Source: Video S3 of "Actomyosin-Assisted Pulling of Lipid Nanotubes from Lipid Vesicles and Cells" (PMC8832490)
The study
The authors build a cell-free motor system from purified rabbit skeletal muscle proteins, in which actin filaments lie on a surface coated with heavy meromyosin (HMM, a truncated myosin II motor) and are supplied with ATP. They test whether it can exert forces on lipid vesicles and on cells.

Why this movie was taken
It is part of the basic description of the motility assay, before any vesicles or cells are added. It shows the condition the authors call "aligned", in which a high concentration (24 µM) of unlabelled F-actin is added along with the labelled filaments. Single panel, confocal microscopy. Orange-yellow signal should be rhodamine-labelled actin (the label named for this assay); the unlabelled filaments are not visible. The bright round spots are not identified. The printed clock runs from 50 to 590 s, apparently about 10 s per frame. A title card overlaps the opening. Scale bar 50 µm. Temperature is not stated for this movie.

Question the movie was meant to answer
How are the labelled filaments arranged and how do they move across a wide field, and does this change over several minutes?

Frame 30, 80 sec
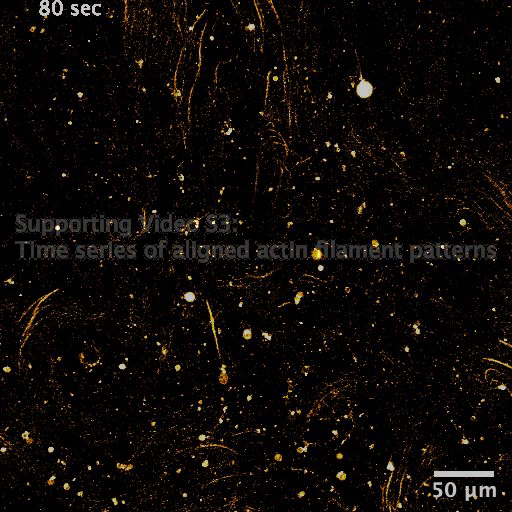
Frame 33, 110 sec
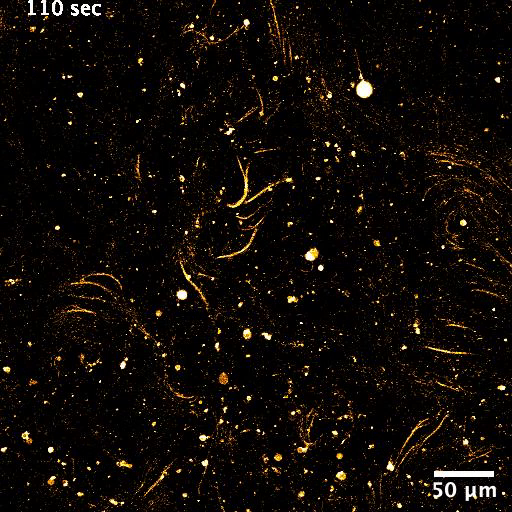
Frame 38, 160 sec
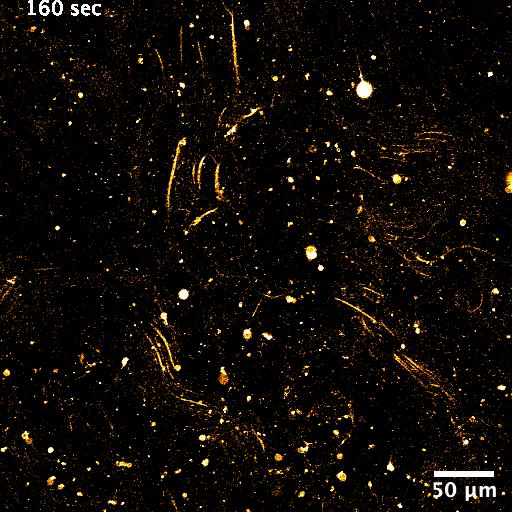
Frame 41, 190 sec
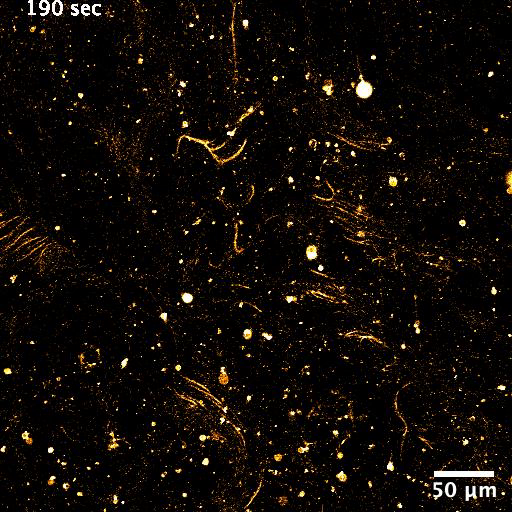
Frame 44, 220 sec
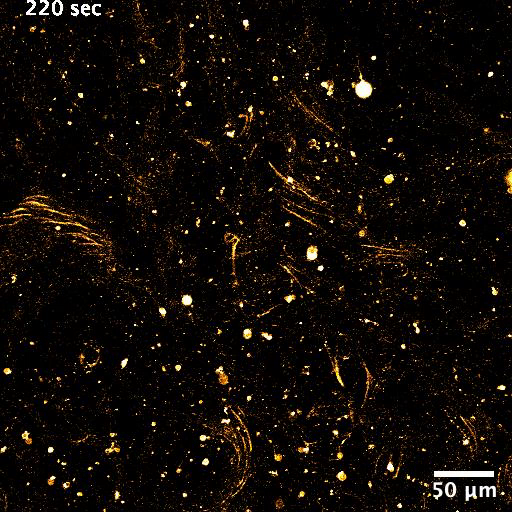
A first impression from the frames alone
Loosely held round bodies are pushed several micrometres and then come back, as if tethered. Seen: the left-of-centre body shifts about 5 µm leftward around 80-120 s, as a bright streak glides past it, and is back near its start by about 190 s. It shifts about 7 µm along the array's heading at 340-370 s, then creeps most of the way back by about 510 s. The right-of-centre body jumps about 7 µm the other way near 370-380 s and is back by about 400-420 s. Nearby bodies, including the large one, stay fixed, so stage drift is excluded. The notes recorded the shift at 370 s but not the return. Inference: gliding actin may load bodies held by an elastic link, or by trapped filaments, that recoils. Alternatively, a later stream with another heading drags the left body back; strands running down and leftward do pass it near 480-510 s. Either way these unplanned beads report local force or flow, which bears on the study's aim of pushing vesicles. Displacements are read by eye from contact sheets.

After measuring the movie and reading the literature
Gliding actin shoves stuck clumps, which partly return
On a carpet of motor-driven actin filaments, two bright clumps about 8 µm wide are shoved 6 to 7 µm, at least once each in the direction the nearby filaments are moving, and later come most of the way back; what brings them back, a spring-like link or filaments moving the other way, cannot be told from this movie.

Actin filaments driven by surface-bound myosin push on whatever lies among them. In this movie, taken to show streams and swirls, two unidentified bright clumps were said to be shoved and to spring back.

The tests that would settle the cause of the returns, removing ATP and seeing all filaments, cannot be run here, and those that could be run do not settle it.

The movements themselves are real: 2 of 2 named bodies, 3 out-and-back events, in a field where most of 14 long-tracked bodies stay put. Drift is below 0.3 px, whereas the moves are 7-9 px, or 6-7 µm.

The left body moves 6.3 µm up-left, returns to within 2.3 µm, jumps 6.9 µm down-right at 340-350 s, slips back 2.4 µm, waits about 60 s, and moves 3.1 µm left and down. It ends 5.6 µm from its start. The right body was not anchored at first: it comes into view at 130 s, is carried about 21 µm and parks. It later jumps 7.2 µm left and returns 5.2 µm in one interval. Its markings turn the same way going out and coming back, about 200° in all, while fixed bodies register 4° or less. Between 420 and 480 s it appears to turn 64° the other way, with a weaker match.

Drag explains the outward moves well. For the left body, the direction of reliable steps agrees with the measured flow (mean 0.76, six steps, no shifted control as high). For the right body the outward steps agree, but the overall test is not significant. Nearby labelled strands do not predict step size in either, and the right body jumps without a labelled strand touching it. Most actin is unlabelled, so an unseen driver is plausible but inferred.

The returns remain open. One step of the left body's first return follows the flow. Its later back-slips seem to go against it, though those estimates are unreliable, and the right body's return has almost no measured flow. These favour recoil. The pause, the changing rest position and the unreversed rotation speak against a simple spring. A loose leash, trapped filaments and unseen streams all remain possible.

The source paper's text, Figs 1-2, S2 and S9 do not report these moves. Actin on HMM is known to carry beads and liposomes and to rotate about an attached quantum dot. This is a modest new case of a known kind, not testable in the three other movies opened.

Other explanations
For the RETURNS:
1. Elastic link or trapped filament recoiling, as sole cause: about 30%. For: partial returns to within 1.6-2.7 µm in 3 of 3 events; A's back-slips against the estimated flow; B's sudden return with little measured flow. Against: A's 60 s pause, shifting rest position, B's rotation not retraced. A slack or rotating leash would fit these.
2. Drag by a later stream, as sole cause: about 20%. For: A at frame 40. Against: my earlier claim that a labelled curtain carried A left and down at frames 67-73 is not supported by the flow test (frame 67 cos -0.06, not reliable); no opposing flow measured for B.
3. Pivot on one off-centre contact, or rolling: about 5%. For: B's rotation occurs with its jumps. Against: B's three rest positions are nearly in a line after about 200° of turn, which a fixed in-plane pivot does not give.

For ALL moves: bulk fluid flow, under 5% (neighbours do not move; B's dim arrival is for it). Drift, focus or tracking error, under 2%.

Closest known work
Nearest opened: PMC3578877 (passages). HMM-driven actin carries quantum dots and liposomes over 100 µm; aggregates move; one filament rotates continuously with a quantum dot as axis. Same: motor, actin, carriage and rotation. Differs: nanometre cargo linked on purpose, isolated filaments, no out-and-back moves.
PMC3413815 (review, passages): beads, liposomes and bacteria carried by actin or its bundles on HMM. Differs: deliberate coupling.
PMC5489493 (opened by keyword, no match; abstract): collective motion in dense actomyosin assays.
PMC11129142 (abstract only): filament swarms guided by surface topography.
Left as new: partial return of two unplanned, micrometre-sized clumps in a dense actin layer, with one turning without turning back. Seven searches found no report, but cover only open titles and abstracts.

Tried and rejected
- Drift and focus: rejected.
- Strand proximity as predictor of step size: not significant for A or B; a fixed body gave rho 0.32, so the statistic is weak.
- First flow estimate: contaminated by static objects (many zero vectors at A, search-limit vectors at B); several A steps disagreed with it (frames 39, 42, 57, 59). Replaced by a check, which is better but still coarse: reliable for 21 of 50 A intervals and 17 of 45 B intervals.
- My first draft favoured drag for the returns too; a check supports it for the outward moves, for one return step of A, and not for B's return, so that claim is withdrawn.
- Brightness-lobe angle is uninformative for saturated A, so A's rotation is unknown. B's 144° at frames 55-56 without displacement is ambiguous and not used. B's turn between frames 64 and 70 is +64° at correlation 0.60, opposite in sense, so its rotation is not one-way over the whole movie.
- The two-lobed body near (312,253) turns nearly in place (about 76°, later about 140° the other way, one step weakly matched); it has no out-and-back move and is not counted.
- Small-body tracks s6 and s10 are uncertain and were dropped.

